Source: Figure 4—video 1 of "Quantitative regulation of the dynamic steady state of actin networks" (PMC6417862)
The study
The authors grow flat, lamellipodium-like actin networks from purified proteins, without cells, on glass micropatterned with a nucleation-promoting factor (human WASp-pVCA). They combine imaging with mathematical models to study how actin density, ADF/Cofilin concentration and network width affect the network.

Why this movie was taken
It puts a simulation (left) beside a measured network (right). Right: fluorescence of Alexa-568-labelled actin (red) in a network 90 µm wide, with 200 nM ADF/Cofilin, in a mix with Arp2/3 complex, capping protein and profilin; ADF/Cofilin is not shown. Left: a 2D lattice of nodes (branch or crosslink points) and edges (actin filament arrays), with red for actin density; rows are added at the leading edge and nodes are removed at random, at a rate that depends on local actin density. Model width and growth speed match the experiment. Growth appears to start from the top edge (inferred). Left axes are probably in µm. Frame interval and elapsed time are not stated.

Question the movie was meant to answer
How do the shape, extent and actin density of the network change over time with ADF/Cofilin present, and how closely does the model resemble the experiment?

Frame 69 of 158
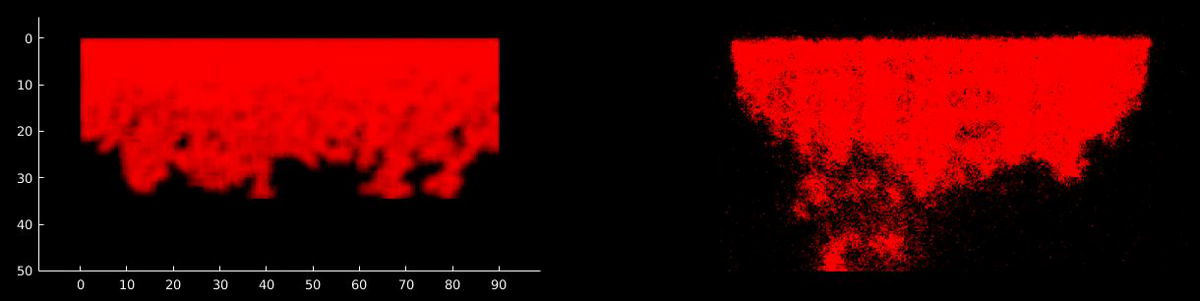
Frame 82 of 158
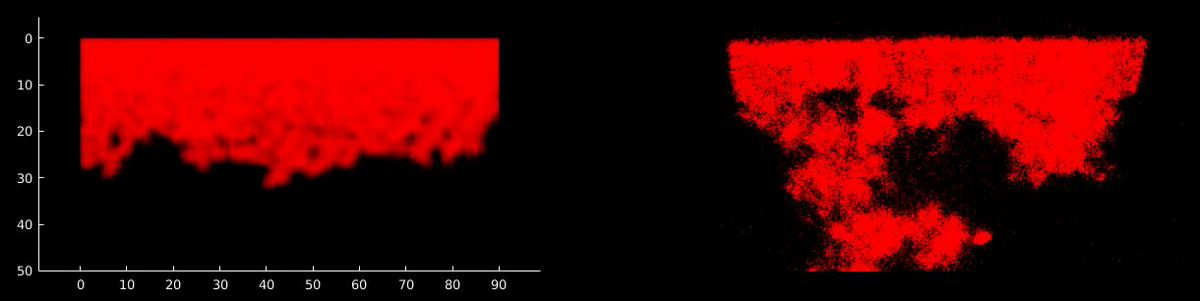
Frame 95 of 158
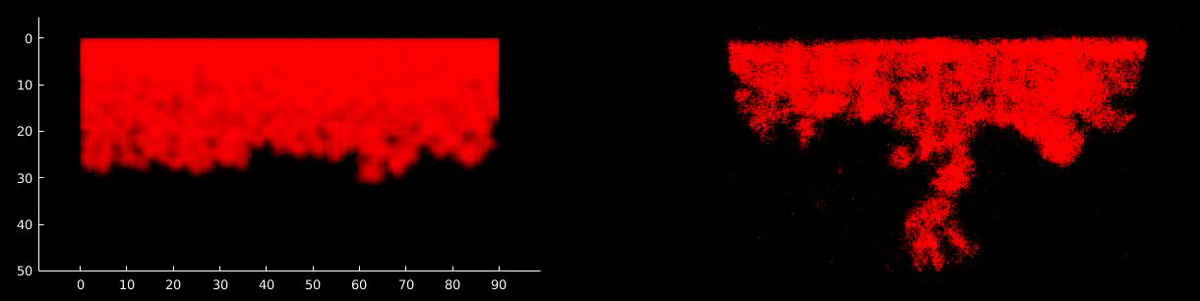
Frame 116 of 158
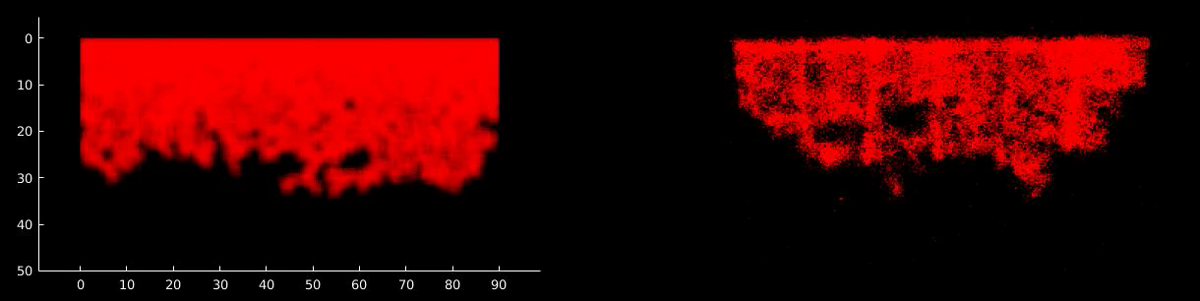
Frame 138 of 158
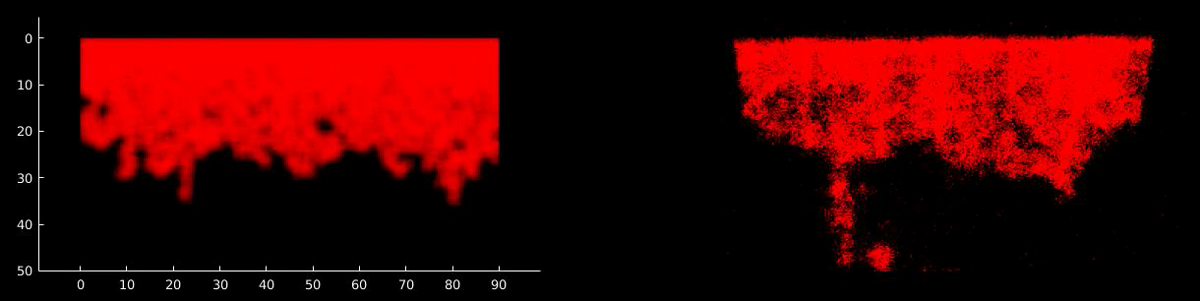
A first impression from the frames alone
Holes recur in the same lanes along the strip and become the next rupture sites. Seen: holes near these two lateral positions precede the large break at frames 80-93. New holes appear in nearly the same lanes at frames 106-115, ride rearward at growth pace, merge and cause the break at frame 133. A further sparse zone overlaps the left lane from frame 133. Known: density-dependent disassembly amplifies initial density differences. Inference: the rupture pattern may be inherited from the strip (uneven WASp-pVCA or Arp2/3 activation) rather than random, so the surface would repeatedly write weak spots into the network. The model's random removal has no such memory.

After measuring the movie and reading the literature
Holes reopen in fixed lanes of actin sheet
In one actin sheet being dismantled by cofilin, holes reopened in the same lengthwise lanes, and the sheet carries dense ribs every 15 µm that also appear in most other networks, so the printed strip probably sets the lanes, although that it causes the tears is untested.

Does a cofilin-treated actin sheet tear at random, or where its leading edge tells it to? First, what is missing. This strip's nucleator was never shown, no other supplied network goes through clear repeated ruptures, and the one early-prediction test did not succeed: newest actin in frames 1-60 does not forecast later lanes above chance, in a display already saturated. So recurrence is seen; its cause is inferred.

In this one network, holes do recur. A lane near 35-42 µm along the strip holds holes at frames 78-82 and a newly born one at frames 99-125; a second, near 17-23 µm, is holed at frames 78-82, 108-138 and 150-155. The new hole rides rearward at 2.1 µm per image update, merges with its neighbour, and the piece below detaches by frame 133. Both large breaks in the interval, 2 of 2, began in these lanes, but the first spread well beyond them, and holes near 63 µm recurred without a large break. There are only 37 real images.

The memory outlasts the material. Density 3-10 µm from the strip is renewed in about 3.5 updates, yet its lateral profile correlates at 0.53-0.60 six to fourteen updates later, above a shift null. One run of the random-removal model falls to 0.06 or lower at those lags, though its cycle averages still reach 0.32. Lanes broadly follow the drifting strip, with two image pairs that do not match.

Part of the memory looks like printing. Dense ribs lie within 1 µm of 15, 30, 45, 60 and 75 µm. The same comb is significant in 7 of 8 other 90 µm networks: 4 of 4 with cofilin and 3 of 4 without. Figure 1 video 1 shows bright seams in the printed pattern before actin covers it, on tiles of about 20 µm, and the group's 2017 methods describe 3 x 15 µm laser rectangles. Stitched tiles are the natural inference. But seams are a minority: without the 15 µm component 72-83% of lane variance remains. The rest may be uneven nucleator or feedback from earlier ruptures; these data do not separate them.

The amplifying rule is already the paper's: breakage rises as density falls, and designed sparse zones are selectively lost. Figure 4 shows one hole and one break from this network; the passages read say nothing about recurrence or seams. Several other figures were not opened, including Figure 2 supplement 1.

Verdict: recurrence is real in one network, strip inheritance is likely but unproven, and part is a by-product of patterning. The useful point is a caution that the random model omits fixed unevenness present on nominally uniform strips.

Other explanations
1. Feedback from an earlier rupture (surviving ribs, local cofilin or monomer depletion): about 13% as main cause, may contribute. For: cycles 2-3 agree better (0.85) than with cycle 1 (0.55, 0.60); early profiles do not predict lanes. Against: 15 µm ribs exist without cofilin in 3 of 4 control networks.
2. Chance recurrence of random breakage: about 7%. For: one network, two large breaks, holes also at five other positions; model cycle r reaches 0.32. Against: experimental lag correlations exceed the shift null; the model run stays at or below 0.06 at lags 6, 10 and 14.
3. Chamber-height unevenness or drifting debris: about 3%. Cannot be excluded for individual lanes; debris specks move and do not stay in lanes; would not give the 15 µm comb.
4. Camera, illumination or compression pattern: about 2%. Against: lanes broadly move with the strip (two pairs do not match) and ribs fall at the same strip fractions at other scales. Saturation exaggerates contrast.

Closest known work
Nearest: PMC6417862 (source, opened): same network, holes, density-dependent breakage and selective loss of designed sparse regions. Left as new: holes recurring in strip-fixed lanes in 1 network, and 15 µm ribs on nominally uniform strips.
PMC5608943 (opened, passages): NPF spot density sets actin density and steering; 3 x 15 µm laser rectangles; no cofilin rupture lanes in passages read.
Michalski and Carlsson 2010, 2011 (cited by the source, not opened): stochastic trailing-edge fragmentation.
PMC10152149 and PMC10949937 (abstract openings only): comet turnover in limited monomer; fascin bundles resisting cofilin.
Nine searches of titles and abstracts (39 and the first) found no report of recurrent rupture lanes; such a search cannot see remarks inside papers.

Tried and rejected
Wrong strip width (378 px) gave a false 16.5 µm spacing; corrected in a check. Model correlation near 1.0 came from including the axis; redone in a check. Fourier scan peaked broadly near 16-17 µm, not 15, and was mixed in other networks; the fixed-position comb test was run afterwards, so it is not an independent preregistered test. Predicting late lanes from f1-60 failed. Seam-only explanation rejected: most variance remains without the 15 µm part. Whole-profile correlation of this network with others is weak to moderate (0.14-0.49). In 30 µm controls a peak at about 15 µm appears in all four but among several other peaks (14.6, 15.4, 14.6, 15.0), so it is not counted. A check's horizontal-seam values for boxes 2 and 3 are unusable. My earlier draft implied all four control networks passed the comb test; the count is 3 of 4.

